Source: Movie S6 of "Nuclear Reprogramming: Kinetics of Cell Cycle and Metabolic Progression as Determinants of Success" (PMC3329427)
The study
The authors clone mouse embryos by transferring cumulus cell nuclei into oocytes (nuclear transfer, NT), compare their cell division timing, gene expression and metabolism with embryos fertilized by sperm injection, and derive embryonic stem cell (ESC) lines from embryos scored as fast or slow by when they reached the three-cell stage.

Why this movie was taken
It is part of testing what the derived ESCs can become in culture. This file shows cells from fast NT embryos; companion movies show cells from slow NT and from fertilized embryos. ESCs were made into embryoid bodies in hanging drops (500 cells each, 3 days), then plated on gelatin for mesoderm differentiation in medium with serum and without leukemia inhibitory factor. Single panel, apparently transmitted light, with no fluorescent marker visible. The donor cells carried an Oct4-GFP transgene, which is not evident here. Frame interval, scale and exact culture day of filming are not stated; no clock or scale bar is printed.

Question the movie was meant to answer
What do the differentiated cells look like and do, does anything in the field move or change, and if so where and with what pattern in time?

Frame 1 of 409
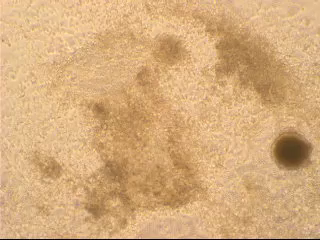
The cloned-embryo ESCs here have left the pluripotent state's usual compact colonies and grown into a spread, multilayered outgrowth on gelatin. Without leukemia inhibitory factor, STAT3 signalling that sustains mouse pluripotency fades; cell contact inside the embryoid body and factors in serum then push cells toward germ-layer fates, including mesoderm. In other mouse ESC cultures, plated bodies flatten, cells migrate out, and some mesoderm becomes cardiomyocytes whose spontaneous calcium cycling and gap-junction coupling make patches beat together. The movie can therefore test whether ESCs from fast NT embryos form working contractile tissue, which one still image cannot show.

At this moment the outgrowth is uneven. Thin, granular cell layers cover most of the field, while irregular central mounds and an elongated ridge absorb and scatter more transmitted light, so cells are probably piled several deep there. Beside them sits a compact, nearly opaque sphere with a thin translucent rim, probably an embryoid body or cell aggregate that has not flattened; its darkness may reflect thickness, a dead core, or both. Individual cell types cannot be identified without markers, and no cell can yet be called a cardiomyocyte. Rhythmic, local shortening that drags neighbouring tissue would be the evidence to look for.

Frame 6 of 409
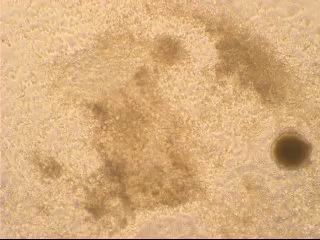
The outgrowth contracts, and the shortening centres on the thin streaked sheet. The round mound and the smaller one beside it are drawn toward the sheet, away from the dense ridge, while the sheet's far edge and the tissue along its outer side move inward to meet them. Convergence from opposite sides means the sheet itself shortens; the mounds are probably loads at its margin. The ridge and opaque sphere stay in place, so movement of the whole dish or camera cannot explain this.

The mounds complete their shift by frame 2, hold, and begin to ease by frame 6, unlike the steady advance of crawling cells. The lower central mass also draws inward, with a stroke similar to the smaller mound's, but reaches its limit only around frames 4–5. Contractile tissue may therefore extend beyond the sheet, or the sheet may be dragging it.

Calcium-triggered actin–myosin shortening, transmitted through adhesions and matrix, is the probable cause. Elastic recoil of stretched tissue could also converge, and with no return stroke yet, neither a beat nor cardiomyocyte identity is established.

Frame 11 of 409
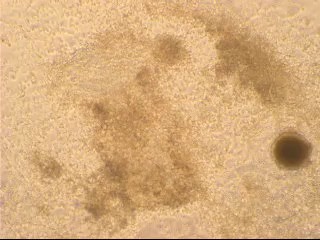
The tissue now makes its return stroke. The two mounds move back toward the dense ridge and recover essentially all of their displacement, the sheet's far edge moves outward again, and the lower central mass also returns. The ridge and opaque sphere again stay put, so the strain is confined to the sheet, mounds and central mass; the dark cluster at the edge of that mass moves less than the mounds but does take part. Reversal by all these parts argues against crawling or a one-way detachment and favours one contraction–relaxation cycle.

The return is spread over about five frames, whereas the earlier shift came quickly and then held. That asymmetry makes the shortening of the sheet the likelier active stroke and weakens the recoil alternative. The far edge of the sheet lengthens first and the lower mass last, so relaxation is staggered. In cardiomyocytes, calcium is pumped back into the sarcoplasmic reticulum, cross-bridges release, and stretched matrix and neighbouring cells restore length; the same probably happens here. A single cycle does not show rhythm, and smooth muscle-like cells remain possible.

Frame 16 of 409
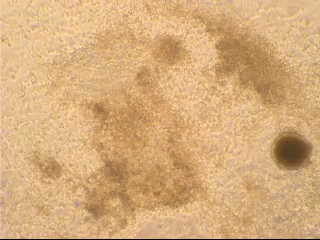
The tissue is now mechanically quiet. The round mound, the smaller one beside it and the streaked sheet hold the positions they reached on the return stroke, with no clear drift or second pull. The return was therefore essentially complete, and this is probably the relaxed length of the outgrowth, set by the balance between elastic matrix, cell adhesions and resting tension.

A discrete pull, a slower release and then a pause fit an excitable contractile patch better than crawling, which would keep shifting the tissue. If these are cardiomyocytes, the pause would correspond to diastole: cytosolic calcium stays low while, in other immature ESC-derived heart cells, pacemaker currents and spontaneous sarcoplasmic reticulum calcium release bring the membrane back toward threshold. None of that is visible here, and the quiet interval alone cannot separate cardiac from smooth muscle-like cells. The next pull, and whether later pauses have similar length, will show if this is rhythm.

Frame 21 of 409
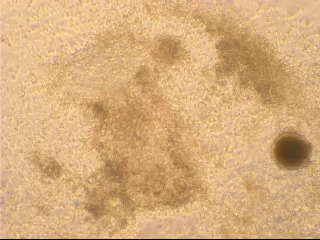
The outgrowth begins a second pull, and this time its starting place is visible. After a quiet interval, the round mound and the smaller one step abruptly toward the streaked sheet in the very last frame, reaching well over half their stroke, while the sheet's far edge moves inward to nearly its full extent. The dark cluster and upper central mass are drawn toward the sheet too, but the lower central mass has hardly moved. The ridge and opaque sphere stay still. Contraction thus begins in the sheet, and the nearby central tissue is probably being pulled before it shortens itself.

A sudden onset after rest suggests that an excitable patch crossed threshold, probably releasing calcium that started actin–myosin shortening in many coupled cells nearly together. Passive recoil or crawling explains this poorly. The two onsets lie roughly 20 frames apart, but one interval does not establish regularity. Repeated spontaneous twitching favours cardiomyocytes over slower smooth muscle-like cells, although the unknown frame interval and absent markers leave that identity provisional.

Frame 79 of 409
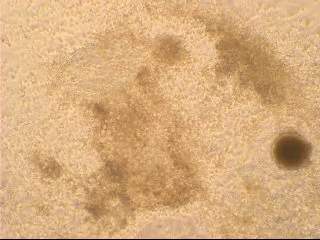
The outgrowth keeps beating, and the repeated pulls now look like a rhythm. After the pull at frame 21, new pulls begin near frames 39–40 and 59–60, 19–20 frames apart, and the tissue is at rest again now. In the latest, the mounds move toward the streaked sheet within two to three frames, hold briefly, return over roughly five to seven, then rest. The mounds are displaced at frame 21 but relaxed now, so their different positions reflect phase, not migration.

Each pull starts in the sheet and reaches the lower central mass about one frame later. The stroke keeps its path and size, and the tissue regains its resting length without drift, fatigue or tearing. A cell group with its own pacemaker activity is probably driving gap-junction-coupled neighbours, with calcium removal setting the slower release. Regularity alone does not prove heart muscle: intestinal smooth muscle cultured with its pacemaker cells also contracts rhythmically, though only about once every four seconds (PMC6131399). The brisk twitch favours cardiomyocytes if filming was at video speed, which is a guess. The ridge and sphere remain still.

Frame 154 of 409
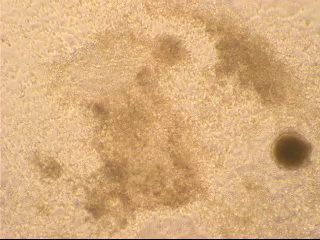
The outgrowth keeps contracting with the same basic beat and shows no sign of remodelling or fatigue. Four pulls occur, near frames 80, 100, 119 and 138, at intervals of about 19–20 frames. In the latest, the two mounds move toward the streaked sheet around frames 136–139, hold, and drift back by about frame 149, then rest at nearly the same positions as at frame 79.

Contraction sweeps through the tissue in a fixed order. The sheet shortens first, and the lower central mass follows by about 1.3 frames in every beat and also relaxes about a frame later. The upper central mass and the dark cluster first lurch toward the sheet, then are drawn partly back as the lower mass shortens. Dragging alone would not easily produce this reversal, so the lower mass probably contracts by itself, activated by excitation conducted from the sheet, or possibly by the stretch the sheet imposes. Sustaining this requires repeated calcium release and removal and enough ATP for myosin and calcium pumps, so the contractile patch is probably metabolically healthy. The ridge and sphere remain still, so beating has not visibly recruited them.

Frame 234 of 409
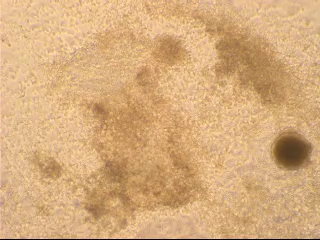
The contractile tissue is still keeping its beat, with no visible change in its resting state. Four more pulls occur, near frames 157, 177, 198 and 218. In the latest cycle, the two mounds jump toward the streaked sheet around frames 217–218, stay displaced to about 221–222, ease back by roughly 227–229, then rest. Intervals vary only between about 19 and 21 frames, and ten have passed since the pull at frame 21.

The sheet leads and the lower central mass follows by about 1.5 frames in all four beats. Such steady timing with an unchanging order suggests that one dominant pacemaker group, probably in or near the sheet, keeps resetting its coupled neighbours, since competing pacemakers would probably produce uneven intervals or a changing order. The mounds return to almost their frame-154 positions, so adhesions and matrix are probably storing and returning strain elastically rather than yielding. If the movie was recorded at 25–30 frames per second, which is a guess, the rate would be about 1.3–1.5 beats per second, faster than the roughly 0.7 reported for one purified mouse ESC-derived cardiomyocyte culture (PMC4575154) but still plausible for heart cells. The ridge and sphere still do not join in.

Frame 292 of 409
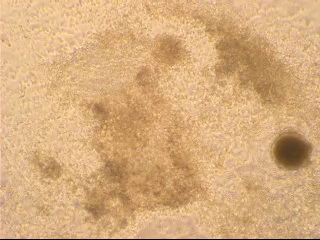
The contractile tissue keeps the same beat, and its resting state has not visibly changed since frame 234. Pulls begin near frames 236, 256 and 276, 19–20 frames apart. In the latest, the two mounds move quickly toward the streaked sheet between about frames 275 and 278, stay displaced until about 281, return by roughly 286–287, then remain near their resting positions.

The unchanging pattern suggests a stable contractile architecture. The sheet draws in from its far edge, its outer side and the mounds together, so shortening is not confined to the direction of its streaks. Its cells may therefore contract along several directions, and myofibrils cannot be resolved. The round mound moves almost without deforming while tissue beyond the smaller one is stretched, as expected if the mounds are mostly passive loads. The lower central mass compacts around its own centre, separate from the sheet's, which suggests a second strong contractile region. The dark cluster lies between these two pulls, which may be why its net shift is smaller. The ridge and sphere remain still; they may lack contractile cells, electrical coupling or mechanical connection, and motion alone cannot distinguish these.

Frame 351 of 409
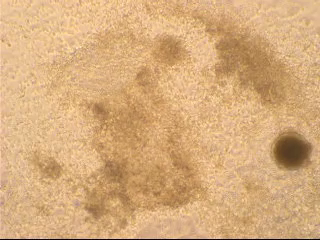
The contractile tissue is still beating at full strength, and the outgrowth has returned to essentially the same resting state as at frame 292. Pulls begin near frames 295, 316 and 334. In the latest, the two mounds move toward the streaked sheet between about frames 333 and 336, stay displaced to about 339, ease back by 345–347, and are at rest by 349–351. Their stroke is as large as in earlier beats, so the force delivered to the tissue has probably not fallen. The sheet again leads the lower central mass.

The intervals, 19–21 frames, fluctuate without lengthening. The steady rate adds something: pacemaker currents and calcium pumping are strongly temperature-dependent in cardiac cells, so a cooling or ATP-starved culture would probably slow down or relax more sluggishly, and neither is evident. The ridge and sphere remain still. The movie therefore supports sustained, probably cardiac, function in fast NT-derived cells, but one patch cannot show how efficiently they differentiate compared with the other lines.

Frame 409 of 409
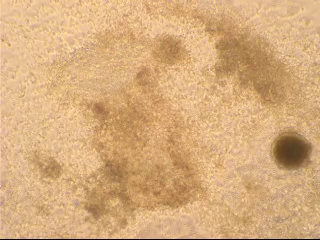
The contractile tissue completes three more beats, near frames 354, 373 and 393, and ends the movie relaxed and unfatigued. In the last, the two mounds sit at rest at frame 391, are mostly pulled toward the streaked sheet by 394, stay displaced to about 398–399, and return by roughly 404, then hold through 409. The pull still starts faster than it releases, as expected if calcium release recruits myosin quickly and calcium removal and elastic recoil set the return.

This onset is the nineteenth interval since the pull at frame 21, averaging 19.6 frames with no missed beat and no slowing. The sheet still leads the lower central mass by about 1.4 frames, as it has throughout. A stable pacemaker group in or near the sheet, with excitation spreading into the central mass, explains this best and fits spontaneous, coupled cardiomyocytes; troponin or α-actinin staining would be needed to confirm it. The ridge and sphere remain still, so beating stays local. Fast NT-derived cells probably made working cardiac tissue here, but this movie cannot rank them against the other lines.

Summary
Cells from fast NT embryos have formed an outgrowth containing rhythmically contractile tissue. Frames 1–6 show the streaked sheet shortening, with the two mounds and its far edge drawn inward from opposite sides; frames 6–11 show the release, and frame 16 rest. From frame 1 to about 394 there are 21 pulls, none missed, at a mean interval of 19.6 frames (range about 19–21) and with nearly constant stroke. Tissue shortens within two to three frames, holds, relaxes over several more and rests.

Every beat has the same order. The sheet contracts first; the lower central mass follows about 1.3 frames later, compacts around its own centre and relaxes later too. Probably, pacemaker cells in or near the sheet trigger calcium-driven actin–myosin shortening that spreads through coupled neighbours; calcium removal and elastic matrix then restore length. Resting positions at frames 16, 79, 292 and 409 nearly match, so the tissue neither migrates nor visibly tires. The ridge and opaque sphere stay still.

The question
The movie answers the movement question clearly and the cell-identity question only partly. Differentiated cells form thin layers, thicker mounds, a ridge and an unflattened aggregate. The sheet, mounds and central mass move rhythmically; the ridge and sphere do not. Frames 1–21 show the pull, release, rest and next pull; frames 59–79, 217–229 and 391–404 show later cycles. In frames 20–23 motion passes from the sheet to the lower mass. Spontaneous, coordinated beating with an ordered spread fits cardiomyocytes best, and the titles of the companion movies call their cells beating cardiomyocytes, but without markers or electrical recordings this movie does not prove it. The slow NT movie also beats, less evenly (about 23–34 frames apart), and the fertilized-line movie shows repeated twitching in a small patch. One field per line cannot rank them, and the unstated frame interval leaves the true rate unknown.

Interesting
1. The lower central mass contracts just after the sheet. The delay is certain at this resolution. Its own compaction and the reversal of tissue between the two make passive dragging alone unlikely, but whether it is triggered by conducted excitation or by stretch is a guess. Calcium imaging with motion mapping, then gap-junction block or local cutting, could separate these.

2. The interval has a spread of only about 3%, and the sheet leads in all 21 beats. This could mean one dominant pacemaker group in or near the sheet; I am confident of the regularity and order, moderately of the explanation. Electrode or voltage-dye recordings would locate the origin, and blocking HCN channels or ryanodine receptors would test membrane and calcium clocks.

3. The ridge and sphere never visibly join, although the outgrowth beats throughout. They may lack cardiomyocytes, electrical coupling or mechanical connection, or be too stiff to move. Their stillness is clear at this resolution; the reason is a guess. Local pacing with calcium imaging, followed by troponin and connexin 43 staining, would help distinguish these.

